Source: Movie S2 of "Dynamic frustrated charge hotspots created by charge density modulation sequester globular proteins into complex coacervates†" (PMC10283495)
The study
The authors make cell-free droplets (complex coacervates) by mixing a positively charged polypeptide, poly-L-lysine, with a negatively charged block copolymer, PEG-poly(aspartic acid). They replace some of the polymer's charged side chains with neutral groups and test how this affects the droplets' behaviour towards globular proteins, as a synthetic model of biological condensates.

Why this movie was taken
It follows ready-made droplets and a protein over time. The polyanion carries neutral hydroxypropyl groups, PEG-P(Asp-Pr-OH), with linear charge density 0.46 (unmodified polymer = 1.0). The protein is bovine serum albumin labelled with FITC (FITC-BSA, green), negatively charged at pH 7.4. Single panel: grey transmitted-light image with the green channel overlaid. There are no cells. The printed clock runs from 00:00 to 35:00 min; scale bar 20 µm. The moment of protein addition, the salt concentration and the frame interval are not stated for this movie.

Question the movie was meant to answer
How are the labelled protein and the pre-formed droplets distributed, and does either change in appearance over time?

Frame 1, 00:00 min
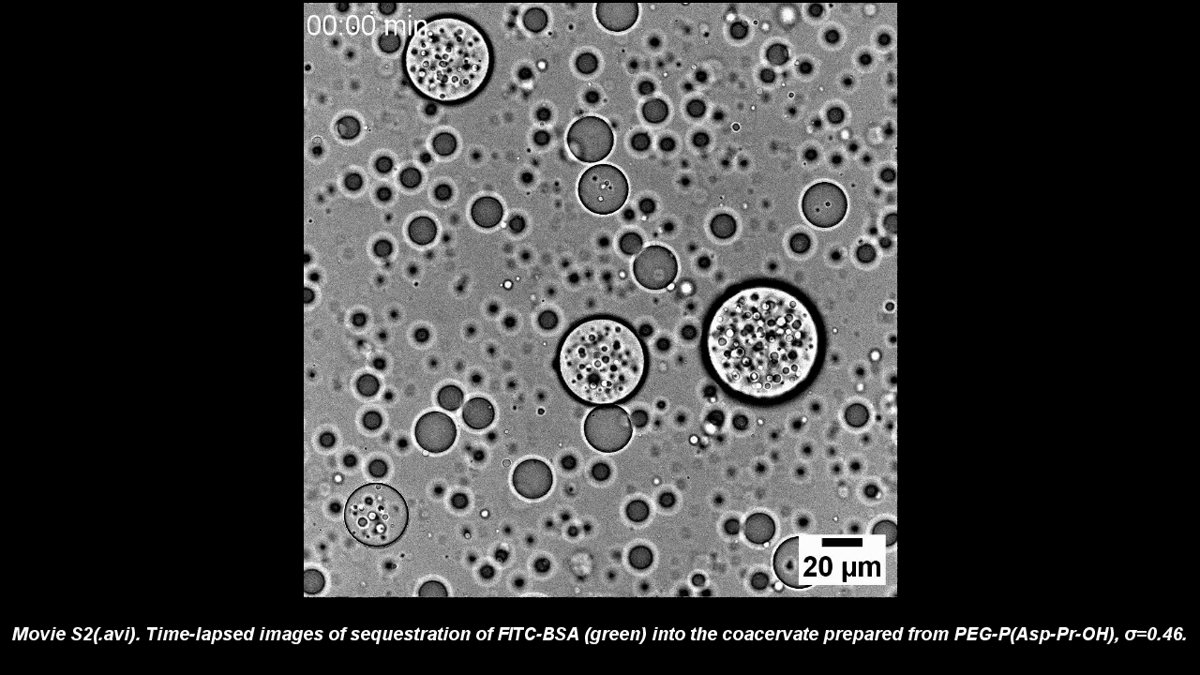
The droplets are a polymer-rich liquid phase that separates when cationic poly-L-lysine pairs with the anionic aspartate blocks of PEG-P(Asp-Pr-OH), releasing small counterions and leaving a polymer-poor solution outside. Replacing over half the polyanion's charge with neutral hydroxypropyl groups (density 0.46) should leave fewer ion pairs, and probably a looser, more hydrated network. The experiment asks whether BSA, net negative at pH 7.4, stays in solution, collects at droplet surfaces or enters them, where it could bind free lysines or other groups, and whether its presence alters the droplets.

At the start, the two liquid phases already coexist: droplets from a few to roughly 55 µm across are round and smooth-edged, as interfacial tension would make them. Several touch without visibly merging, though some may lie at different heights. The largest hold many small vesicle-like inclusions, most likely vacuoles of dilute phase trapped during mixing or coalescence, or expelled as the network rearranged; mid-sized ones hold few or none. The brighter interiors and thick dark rims of the largest droplets probably reflect refraction and focus rather than composition.

No FITC-BSA signal is visible inside, outside or around any droplet. The protein may not have arrived, or may be too dilute to show at this display setting, so this frame serves as the baseline.

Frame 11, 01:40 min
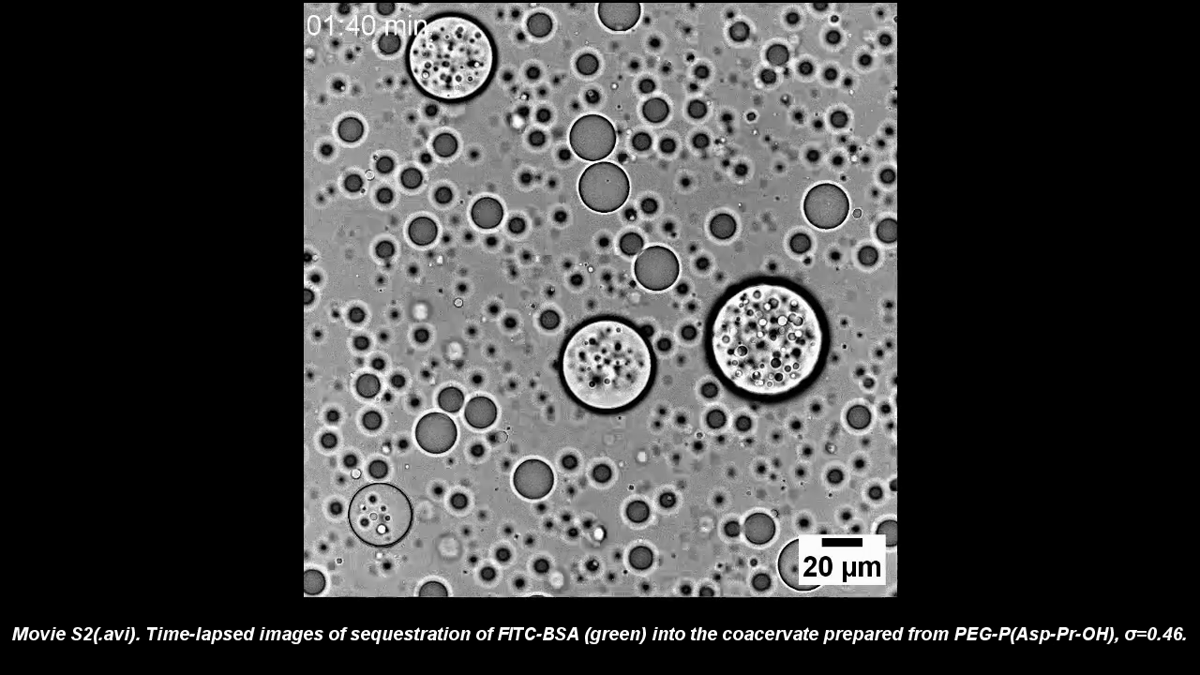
The coacervate droplets are behaving as liquids that are still relaxing. The large central droplet absorbs the smaller one touching it: around 01:00 min the two overlap, with the small one's near edge lost, and by 01:20 a single, slightly larger round droplet remains. Interfacial tension drives this by reducing surface area. The new droplet's near side is almost free of vacuoles, probably marking material from the vacuole-free partner; that patch persists at 01:40, so the contents mix more slowly than the outline rounds up. Other touching pairs stay separate, perhaps because of residual solution or PEG chains between them, or a height difference.

Vacuoles are also being cleared. Mid-sized droplets lose nearly all of theirs, while the largest still hold many. Trapped dilute phase is probably escaping at the surface or dissolving into the network, a shorter route in smaller droplets.

FITC-BSA is still not detectable anywhere, so these changes cannot be attributed to protein uptake.

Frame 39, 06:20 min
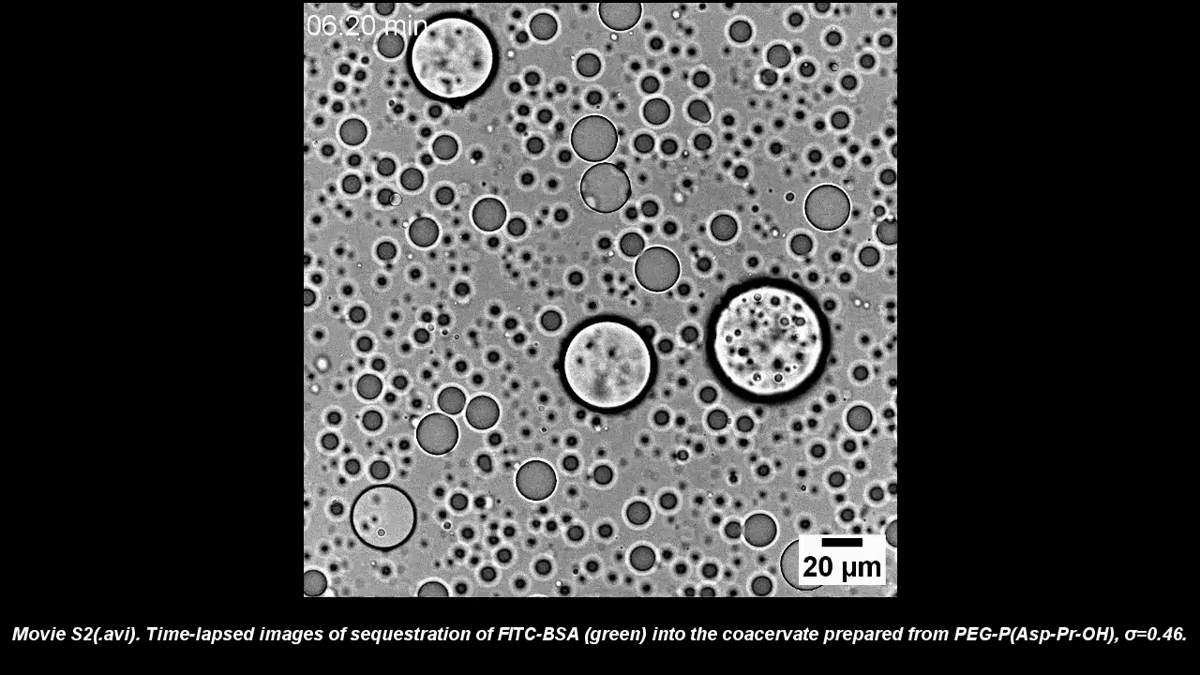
The droplets continue to clear their trapped dilute phase, and size still sets the pace. The recently merged central droplet goes from dozens of distinct vacuoles to a few small ones plus blurred patches, and the similarly sized one at the field's edge follows. The largest droplet thins out but keeps many, as expected if water, ions and dilute polymer must travel farther to the surface. Some of the blurred vacuoles may simply have risen out of focus, being probably lighter than the polymer-rich phase. The large droplets' outlines barely change, so the clearing is internal rearrangement rather than dissolution.

Roughly a third more small droplets now lie between the large ones, while bright, defocused bodies keep appearing and moving on. Dense droplets are therefore probably still settling out of the solution above, so this layer is continually fed. Most larger touching pairs remain unmerged after almost five minutes, so contact alone does not ensure coalescence.

FITC-BSA remains undetectable in either phase and at interfaces, so clearing is proceeding without visible protein accumulation.

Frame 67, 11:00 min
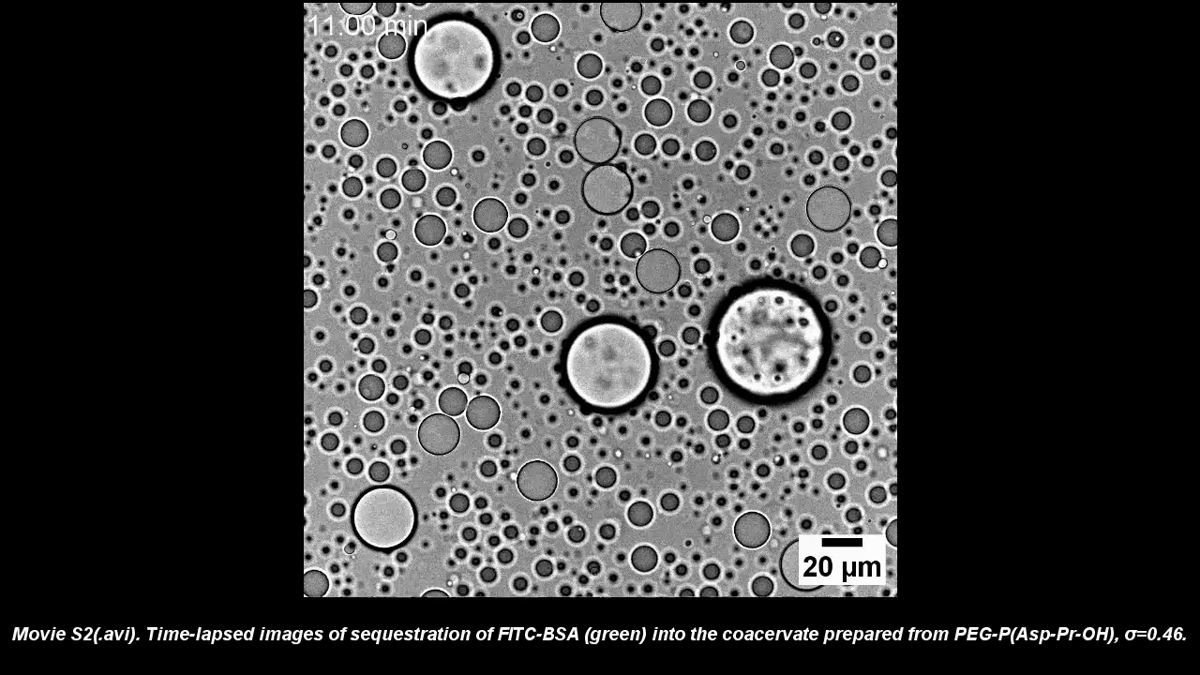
The small droplets are still coalescing, so the coacervate remains fluid. Near the scale bar, a mid-sized droplet and its smaller neighbour become one round droplet by about 07:40, and its centre shifts toward the lost partner, as merging predicts. An irregular small body above the large droplets is also round by 07:00, probably after a similar fusion. The larger touching pair stays separate, so drainage of the film between them, perhaps slowed by PEG, may be limiting.

Vacuole clearing is slowing down. The lower-left droplet loses its last visible vacuoles, the central one keeps a few faint patches, and the largest still holds many, more of them blurred. Focus seems to drift too: mid-sized droplets pale and their bright halos fade without shrinking. Some apparent clearing may therefore be vacuoles leaving focus, and the paling is not evidence of dissolution or protein entry.

FITC-BSA remains undetectable in both phases at 11:00, so partitioning is still unresolved.

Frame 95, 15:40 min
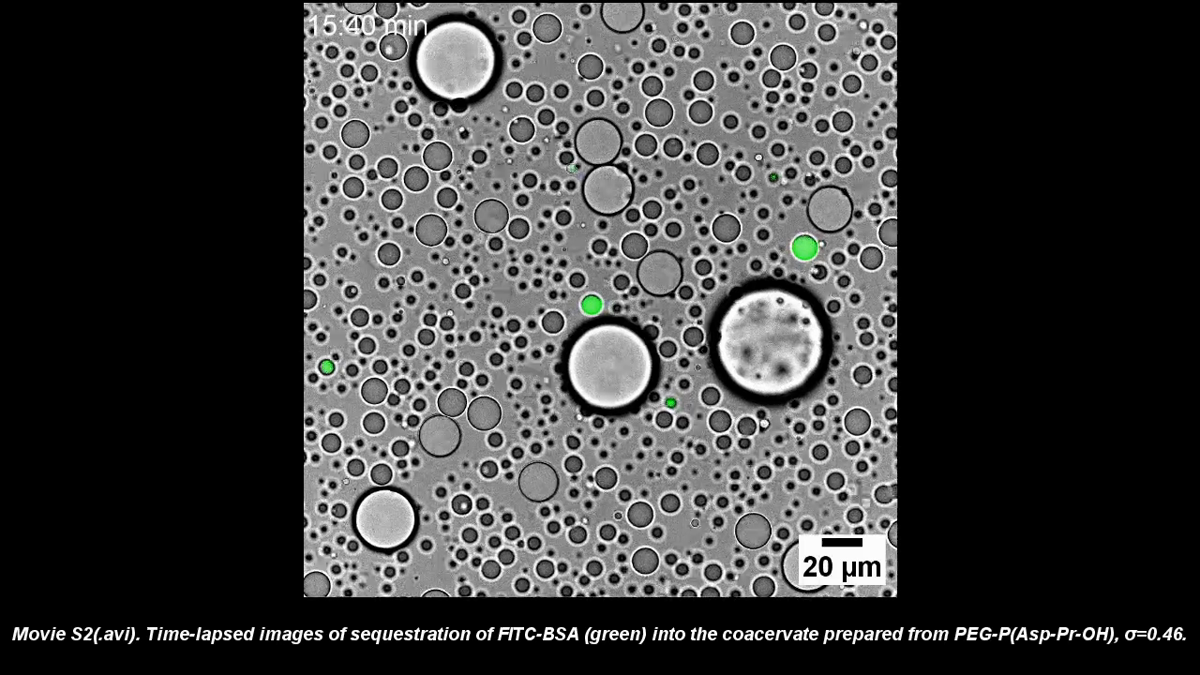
FITC-BSA now arrives inside small droplets that are already loaded, and these hand it on by fusing. At 12:00 a strongly labelled droplet about 7 µm across lies beside an unlabelled one above the largest droplet. By 12:20 they are one droplet about 13 µm across with label in its lower half, and the label reaches nearly the whole interior by 15:40. Its edge advances only about 6 µm in 200 s, an effective diffusivity of order 0.1 µm²/s; a display near its maximum makes this rough. Diffusion in other polylysine coacervates is about 1.7-5.7 µm²/s (PMC8580480), so BSA seems slow here. Binding to lysines, crowding and hydroxypropyl contacts could all contribute.

A second handover repeats this: a labelled droplet touches an unlabelled neighbour above the central droplet at 14:00, and by 14:20 one body remains with an unlabelled cap. A blurred bright body occupies each spot 20 s before the label appears, so the loaded droplets probably sank from the solution above, where they may have met the protein first. Most neighbours stay unlabelled and the solution shows no detectable protein, so there is no uniform uptake yet.

The central and upper-left large droplets lose their last visible vacuoles without detectable protein, so clearing does not require uptake.

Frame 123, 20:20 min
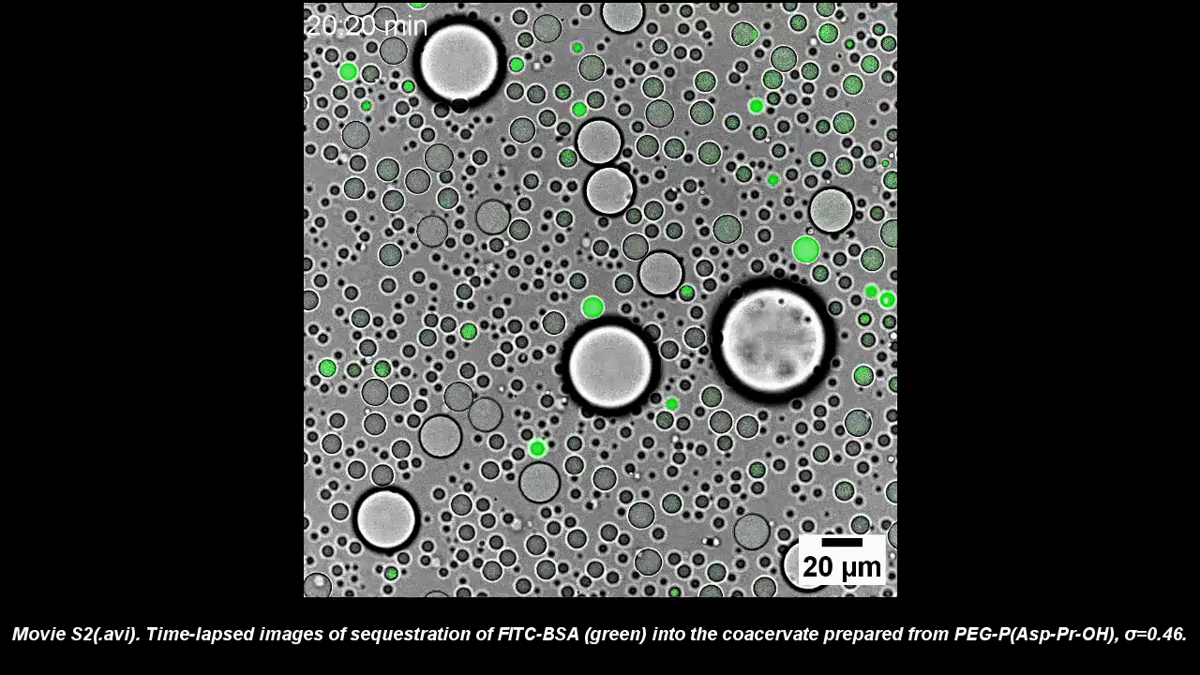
FITC-BSA is now loading the coacervate in two ways. In the first, strongly labelled small droplets keep appearing, probably still by settling, and can pass protein on by fusing. Beside the largest droplet, a small labelled droplet lies next to an unlabelled resident at 16:20; by 17:00 there is one droplet with label on one side. That patch takes more than three minutes to spread through an interior only about 10 µm across, so BSA again moves slowly inside the network.

In the second, many resident droplets gain weak label without a visible labelled partner. This begins near the upper right around 18:00 and extends across the field by 20:20, staying fainter toward the lower left. That pattern suggests dissolved BSA arriving as a gradient and partitioning into the droplets, while the solution itself stays below detection.

Bright droplets persist beside dim ones, so exchange between them is probably slow, although the bright ones sit near the display maximum, which would hide modest losses. The largest droplets show no clear label, perhaps because they have less surface per volume, though their bright transmitted-light interiors could mask a weak signal.

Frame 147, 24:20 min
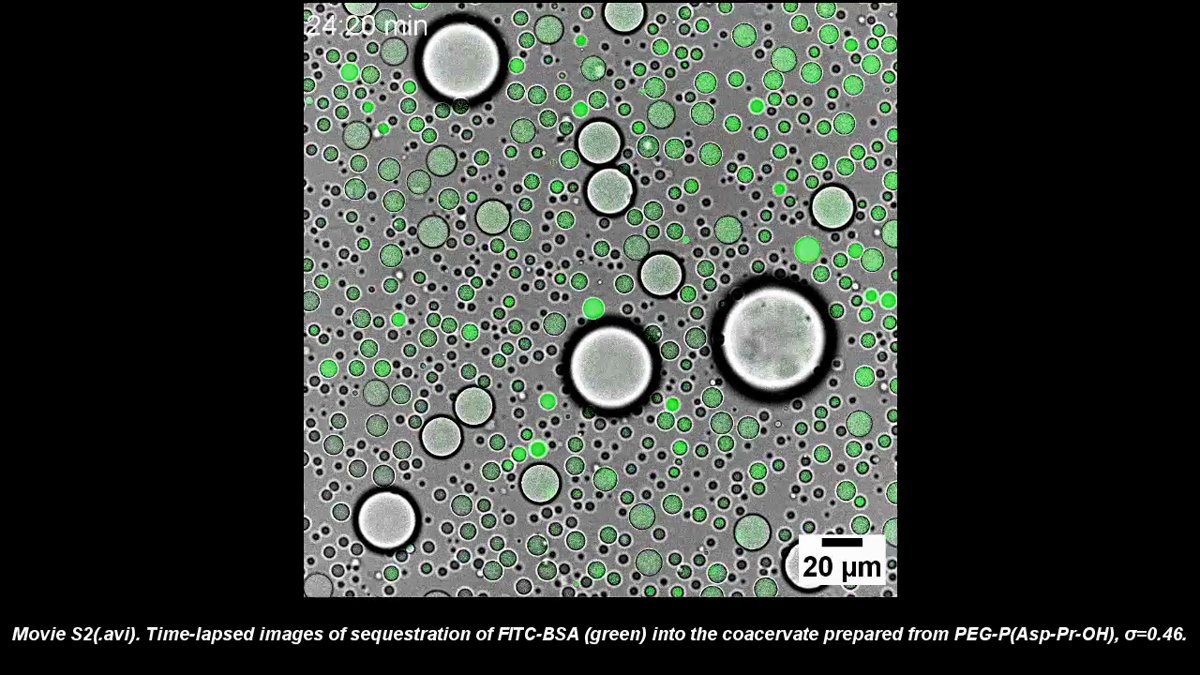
FITC-BSA is now accumulating throughout the droplet population. Nearly all small and mid-sized droplets brighten steadily from 20:20 to 24:20, most strongly toward the upper right, with the lower left lagging. This supports the dissolved-protein route: BSA is probably spreading through the solution as a gradient and partitioning strongly into the coacervate, so the solution itself stays below detection. Most mid-sized droplets brighten across their whole interior, without a lasting labelled rim, so delivery rather than internal diffusion probably limits their uptake.

Larger droplets follow. The touching pair and the droplet near the right edge gain clear label, and a faint, patchy signal appears in the largest. Its earlier lack of label was therefore delay or masking, not exclusion. Its vacuoles also fade further.

The droplets remain fluid while loading: two touching mid-sized droplets left of the central one become a single round droplet between 21:40 and 22:00. Delivery by fusion continues too: just below them, a small labelled droplet at the edge of a mid-sized one at 22:20 becomes a bright patch inside it by 22:40, still visible at 24:20. Neighbours without a visible fusion brighten as well, so fusion alone cannot explain the spread.

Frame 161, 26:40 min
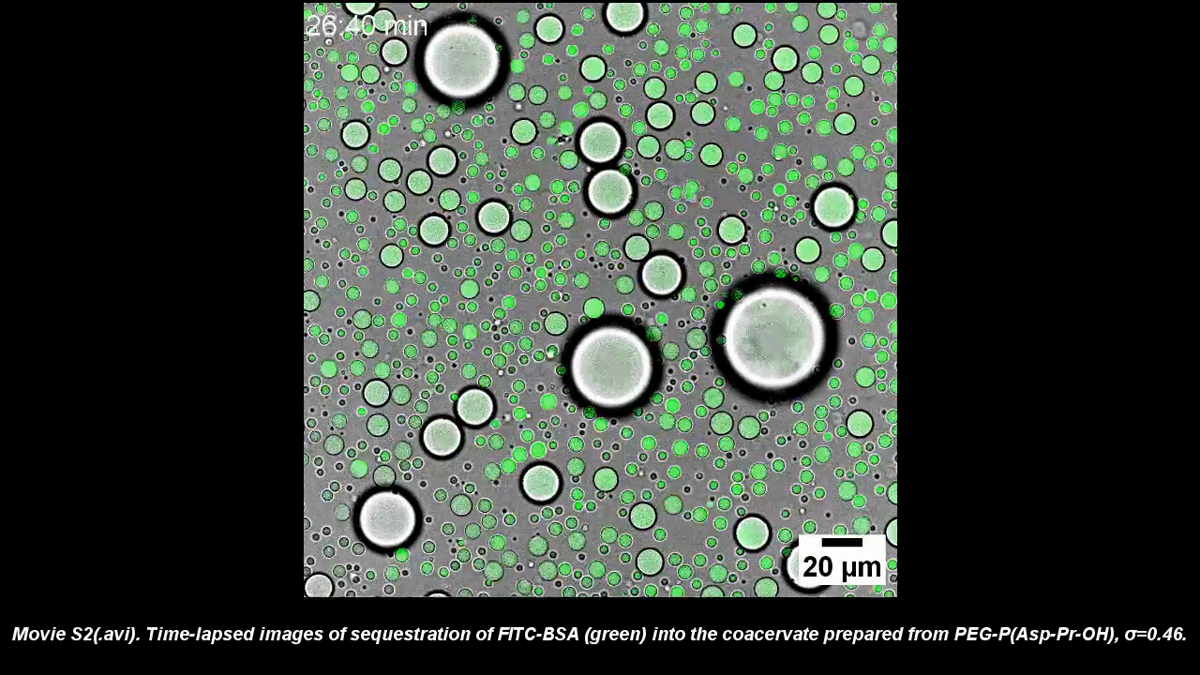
The coacervate keeps sequestering FITC-BSA, and the droplet population is becoming more uniformly loaded. Up to 26:20, with outlines nearly unchanged, small and mid-sized droplets brighten gradually, including the lagging lower left. The central, upper-left and largest droplets also gain a faint interior signal, while the large lower-left one remains weakest. The solution still shows no visible label, consistent with strong partitioning from a dilute supply.

The sharper change at 26:40 is probably a focus shift: within one step, mid-sized droplets gain dark rims and small ones lose their bright halos. The sudden label in many tiny droplets may therefore reflect a better optical section through them rather than a burst of uptake. Likewise, the early-loaded droplets above the central and largest ones now look closer to their neighbours, but mostly because of this step, so protein redistribution between droplets is not established.

Larger touching pairs stay separate and droplet sizes hold, so loading causes no visible dissolution or widespread fusion.

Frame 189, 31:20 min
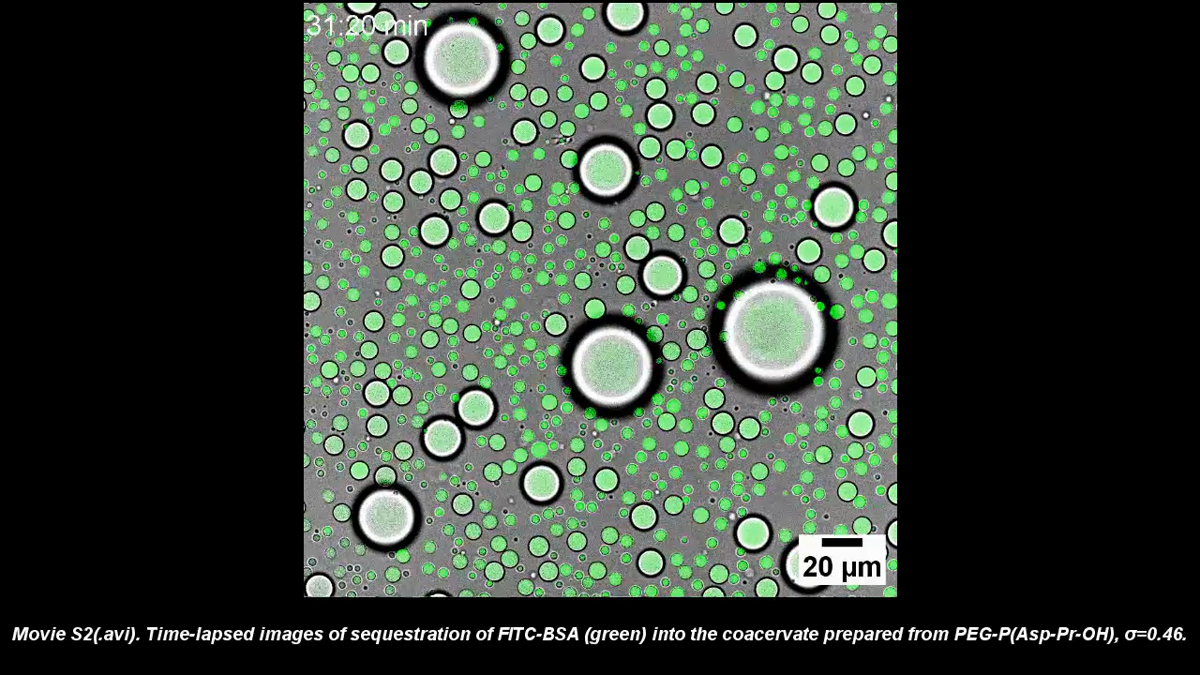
FITC-BSA keeps accumulating in the coacervate while the droplets remain liquid enough to fuse. The larger touching pair above the central droplet, separate at 28:00, is one round, evenly labelled droplet by 29:00. Its diameter is about a quarter larger than either partner's, as expected if two similar volumes combine. Earlier notes emphasised this pair's separation, but it now looks like a long delay, probably while the film between them drained, rather than lasting stability. BSA might have eased fusion by screening surface charge or loosening the network, but the labelled lower-left pair stays apart, so one event cannot show this.

The large droplets also load further. The largest changes from patchy to nearly even interior signal as its last vacuole shadows disappear, while the large lower-left droplet remains weakest. Small labelled droplets seen against the largest droplet's dark rim probably lie beneath its curved edge, so they do not establish surface binding. The solution still shows no detectable label, consistent with continued strong partitioning.

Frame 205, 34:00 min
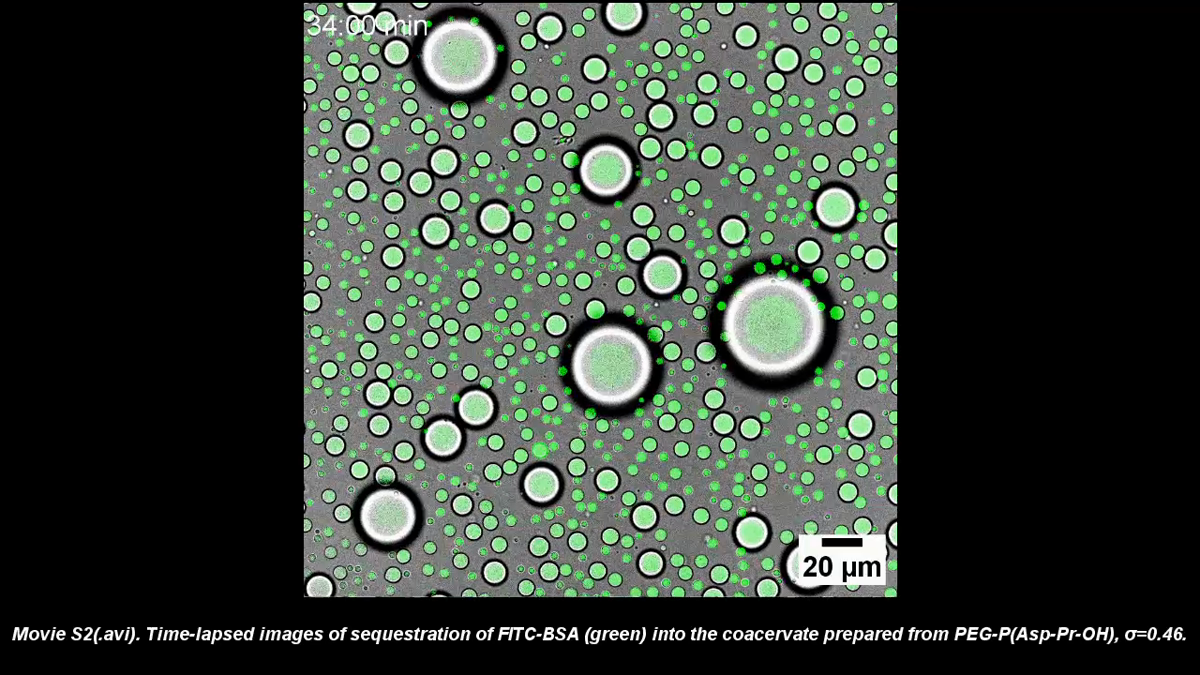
The coacervate now holds FITC-BSA in nearly all its droplets. Small and mid-sized droplets change little in brightness and the solution still shows no label. That fits an approach to partition equilibrium or a dwindling protein supply, but these droplets are close to the brightest level the overlay can show, so the plateau may also hide continued uptake. The central and upper-left large droplets, which are below that ceiling, still gain a little signal. The large lower-left droplet remains among the weakest, so the population is not fully uniform.

The loaded phase is still liquid: two small touching droplets above the central region become one slightly larger labelled droplet between 31:40 and 32:00. The lower-left pair stays separate, so fusion remains occasional, and BSA neither dissolves the droplets nor visibly gels them.

Another focus shift, complete by about 32:40, thickens dark rims and makes small droplets look smaller. Label in the large droplets then looks confined to a central disc, but their bright refractive ring probably masks the periphery, so this does not show a protein-poor shell.

